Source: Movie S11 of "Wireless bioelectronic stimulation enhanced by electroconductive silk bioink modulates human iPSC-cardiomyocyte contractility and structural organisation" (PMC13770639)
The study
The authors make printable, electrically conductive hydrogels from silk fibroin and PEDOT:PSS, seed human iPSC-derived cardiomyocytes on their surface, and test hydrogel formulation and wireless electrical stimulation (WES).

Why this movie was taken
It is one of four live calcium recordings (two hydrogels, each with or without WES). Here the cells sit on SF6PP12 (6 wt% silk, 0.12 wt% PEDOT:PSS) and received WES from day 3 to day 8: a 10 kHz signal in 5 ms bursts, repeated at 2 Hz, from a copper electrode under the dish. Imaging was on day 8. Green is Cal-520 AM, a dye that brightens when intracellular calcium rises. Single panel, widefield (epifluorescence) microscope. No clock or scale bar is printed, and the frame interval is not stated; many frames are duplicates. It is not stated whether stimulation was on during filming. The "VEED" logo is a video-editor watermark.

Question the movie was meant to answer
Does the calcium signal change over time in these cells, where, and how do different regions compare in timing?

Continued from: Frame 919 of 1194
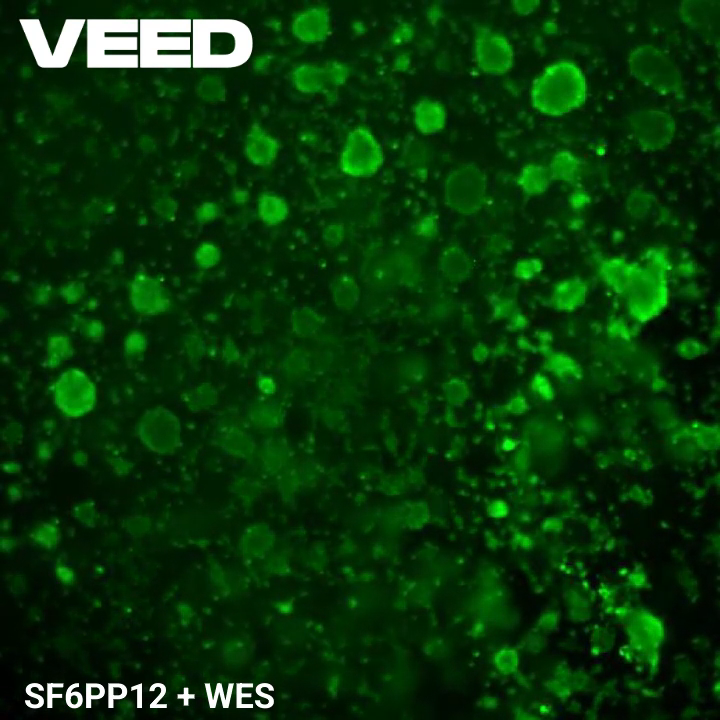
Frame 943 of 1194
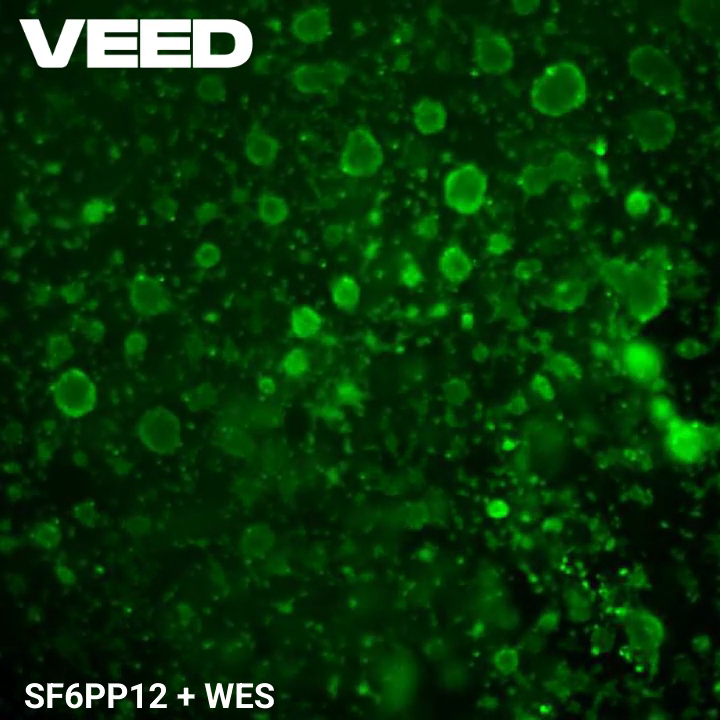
The middle unit takes its turn while the upper network is still clearing calcium, repeating the offset seen over the last cycle. The small cell beside the round upper-middle body is bright first, about 8 frames ahead; the round body and the cell below it then rise within one short step, and the string toward the centre fills in over the next. This returns to the unit's earlier direction after beats that started in the string, so it probably conducts through gap junctions from whichever site fires first. The pair beside the round body is already fading as it fires, which again suggests separate pacing.

A round cell above the irregular cluster fires next, then the blurred right-margin bodies. The margin body nearest the cluster starts faintly, and within another step the whole short chain is bright, so these cells are probably coupled. They fire some 30 frames after the cluster, whereas they preceded it on their only earlier beat, and the cluster has beaten several times between without them. That leaves little case for conduction from margin to cluster.

A blurred, probably deeper body near the bottom also brightens late. The inner lower-left body remains dim.

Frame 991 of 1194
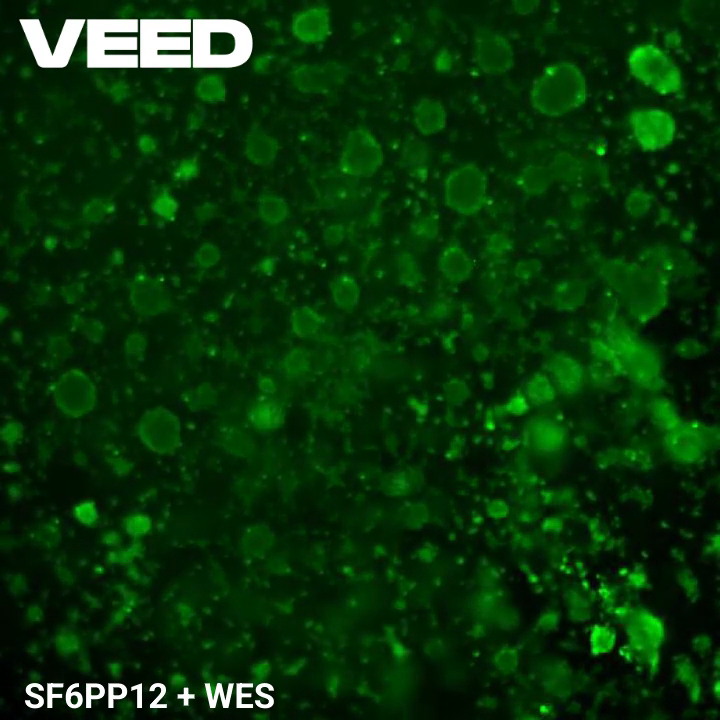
The culture passes into the gap between its two main groups' beats, and smaller, slower or offset groups fill it. The middle unit and the right-margin chain clear calcium together, the chain fading slowly from an early peak. A small upper-left cell and one at the top then fire, with the compact lower-right body rising at nearly the same time. The top cell's beat comes about 65 frames after the upper network's and is again not followed, as expected if those cells are still refractory.

In the row below the cluster, the small lower-end cells fire, and a blurred, probably deeper body joins a few frames later. The rounder upper cells brighten only faintly with that deep body, so they probably catch its light or overlie part of it rather than firing themselves. The cluster stays dim.

The curved lower-right cell rises while its compact neighbour is still bright. It does so about 72 frames after its last beat, its commonest interval, so coincidence explains the overlap better than conduction.

The upper-right pair rises together last, again after the middle unit fades. The inner lower-left body shows no transient.

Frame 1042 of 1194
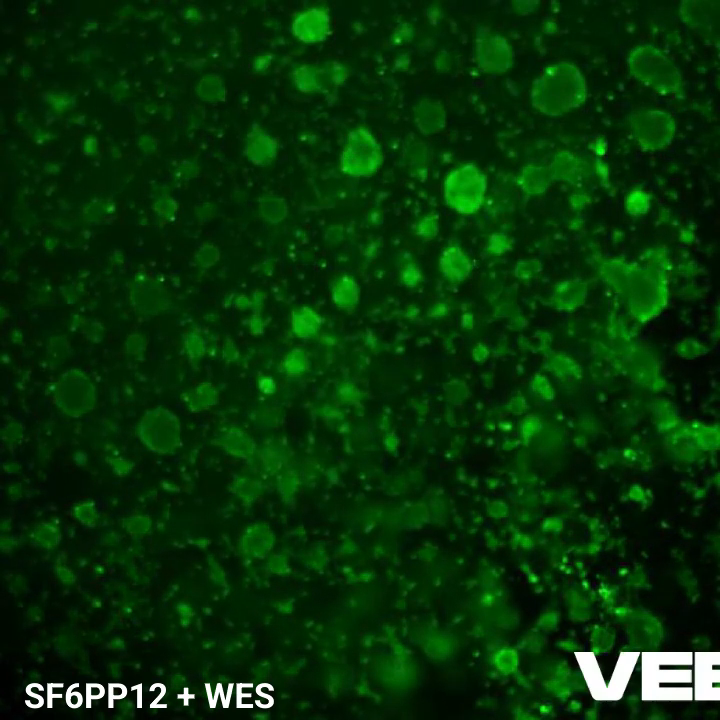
The irregular cluster and the pair beside the round body now fire together while both the middle unit and left-hand body are dim. They have fired together on every beat so far, so they form their own coupled group, joined only intermittently to the upper network. The small two-lobed cell left of the cluster rises a few frames before it, and the upper cells of the row, which had stayed largely dim, rise with it, while the row's lower cells are clearing an earlier beat. The row is therefore not uniformly coupled. The patch left of the lower centre brightens at nearly the same time, again after the upper-right pair; its distance from the cluster favours coincident pacing over conduction. The compact and curved lower-right cells recover together.

As the cluster slowly declines, the small cell beside the round upper-middle body rises about 10 frames before the round body and its string fire, resuming its usual lead, so it probably triggers the unit. Meanwhile the top cell fires, and large bodies to the round body's upper left rise a few frames after the round body. This is probably the start of the upper network's own beat, overlapping the middle unit's by chance. The inner lower-left body shows no transient.

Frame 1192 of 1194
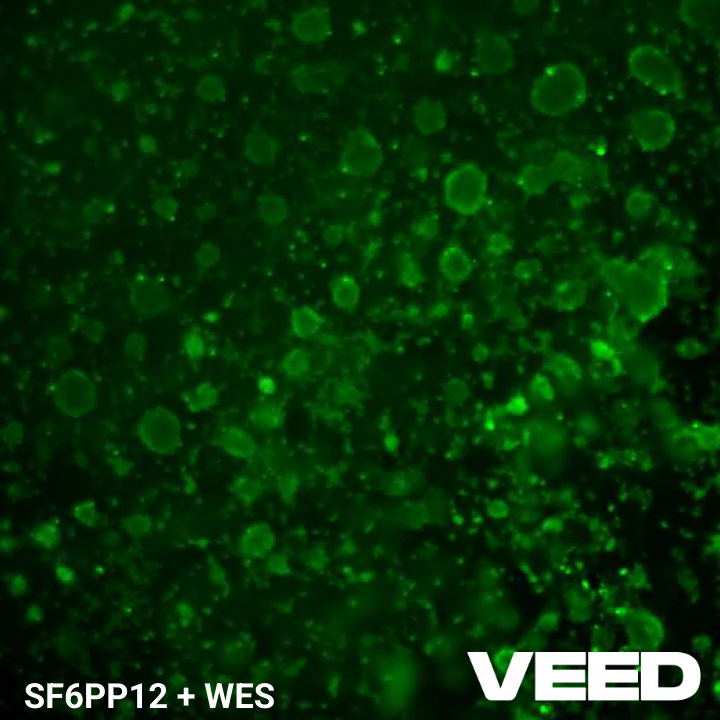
The culture runs through nearly one more full cycle, its groups still taking turns. As the middle unit clears calcium, the upper network completes its beat in the usual order to the left-hand body; the tailed cell fires with it, followed by cells on the right-margin side and, much later, the upper-right pair. The top cell fires once more about 70 frames after the network and is not followed. Finally the irregular cluster and its pair rise, then about ten frames later the round upper-middle body and its string, led by their small neighbour, then the patch left of the lower centre, and all fade. The round body's upper-left neighbours stay dim on this beat, which supports the unit's isolation from the upper network.

In the row below the cluster, lower cells fire first and upper cells well after them; the upper cells then fire again soon, just after the cluster, and the lower ones later. The short interval before that second upper beat suggests conduction from the cluster; the rest fits cells with different rhythms. The curved cell fires twice while its compact neighbour stays dim, so it keeps a faster rhythm.

The inner lower-left body never showed a transient. Overall, the cells cycle calcium in local groups rather than as one synchronous tissue; this recording alone cannot show what stimulation contributed.

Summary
Each beating cardiomyocyte depolarises, admits calcium through L-type channels and releases more from the sarcoplasmic reticulum. SERCA and the sodium-calcium exchanger then clear it, so Cal-520 rises in about 10 to 12 frames and takes about three times longer to fade. Gap junctions probably bind neighbours into beating groups. The frame interval is unknown, so times are frame numbers.

By frame 49 the cells were cycling calcium in staggered groups. Two main groups emerged. An upper network, usually led by a cell at the top and ending at the left-hand body, beat nine times; a middle unit, the round upper-middle body with its string, beat eleven times at unrelated phases. The irregular cluster and the pair beside the round body always fired together. They followed the network on some beats (such as 529 and 919) but fired apart from it by frame 721 and at 1042. The upper-right pair, the row and the lower-right cells kept offset timing. The culture never fired as one tissue.

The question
Calcium changes over time across most of the culture, and regions differ in timing; the movie shows this clearly. At frames 529 and 919 the large upper bodies, left-hand body and cluster are bright while the round upper-middle body and upper-right pair are dim; near frame 363 the round body is bright and the upper bodies are dim.

Timing within groups is best explained by conduction, because order repeats and delay depends on rhythm (below). Between groups, phases drift, so coupling is absent or intermittent. No group fires at a common instant as a shared stimulus would require, but without a time base or stimulus record the movie cannot give beat rates or show what WES contributed. In the companion fields, nearby cells correlated less on the same gel without WES (mean r about 0.14, against 0.34 here), and distant cells hardly at all in either. SF6PP26 with WES fired nearly as one tissue (0.75 nearby, 0.46 far), and SF6PP26 without WES reached 0.45 nearby. These are single fields with different cell density and focus, so they suggest, but do not prove, an effect.

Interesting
1. The upper network behaves like a weakly coupled chain behind a faster pacemaker. The top cell fired fifteen times; on eight of the network's nine beats it led by a few frames. Its beats 50 to 72 frames after a network beat were never followed, while those at 80 or more were. After the shortest interval, 80 frames, delay from the upper bodies to the left-hand body roughly doubled, from about 11 to 23 frames. This fits refractory block and slow conduction; in other work, gap-junction uncoupling slows propagation and makes it discontinuous [PMC4201087]. Stretch through the gel or current through PEDOT:PSS is more speculative. I am fairly confident of conduction, not of its path. Pacing the top cell, gap-junction block and blebbistatin would test it.

2. The middle unit can conduct either way. On eight of eleven beats a small cell beside the round body fired 6 to 11 frames ahead and the round body led the string. After that cell fired alone (before frame 571), the next three beats started in the string. The direction differs by only a step or two, so I am moderately sure; faster voltage imaging and ablation of the small cell would test it. The row below the cluster is different: its apparent reversals come mostly from cells with different periods.

3. Not every loaded body beats. The inner lower-left body only dims slowly while its neighbours more than double in brightness, and a small lower-right body shows one transient after frame 640 that takes over 100 frames to clear. They could be non-myocytes or damaged cells. I am unsure which; local pacing, caffeine and troponin staining would help.

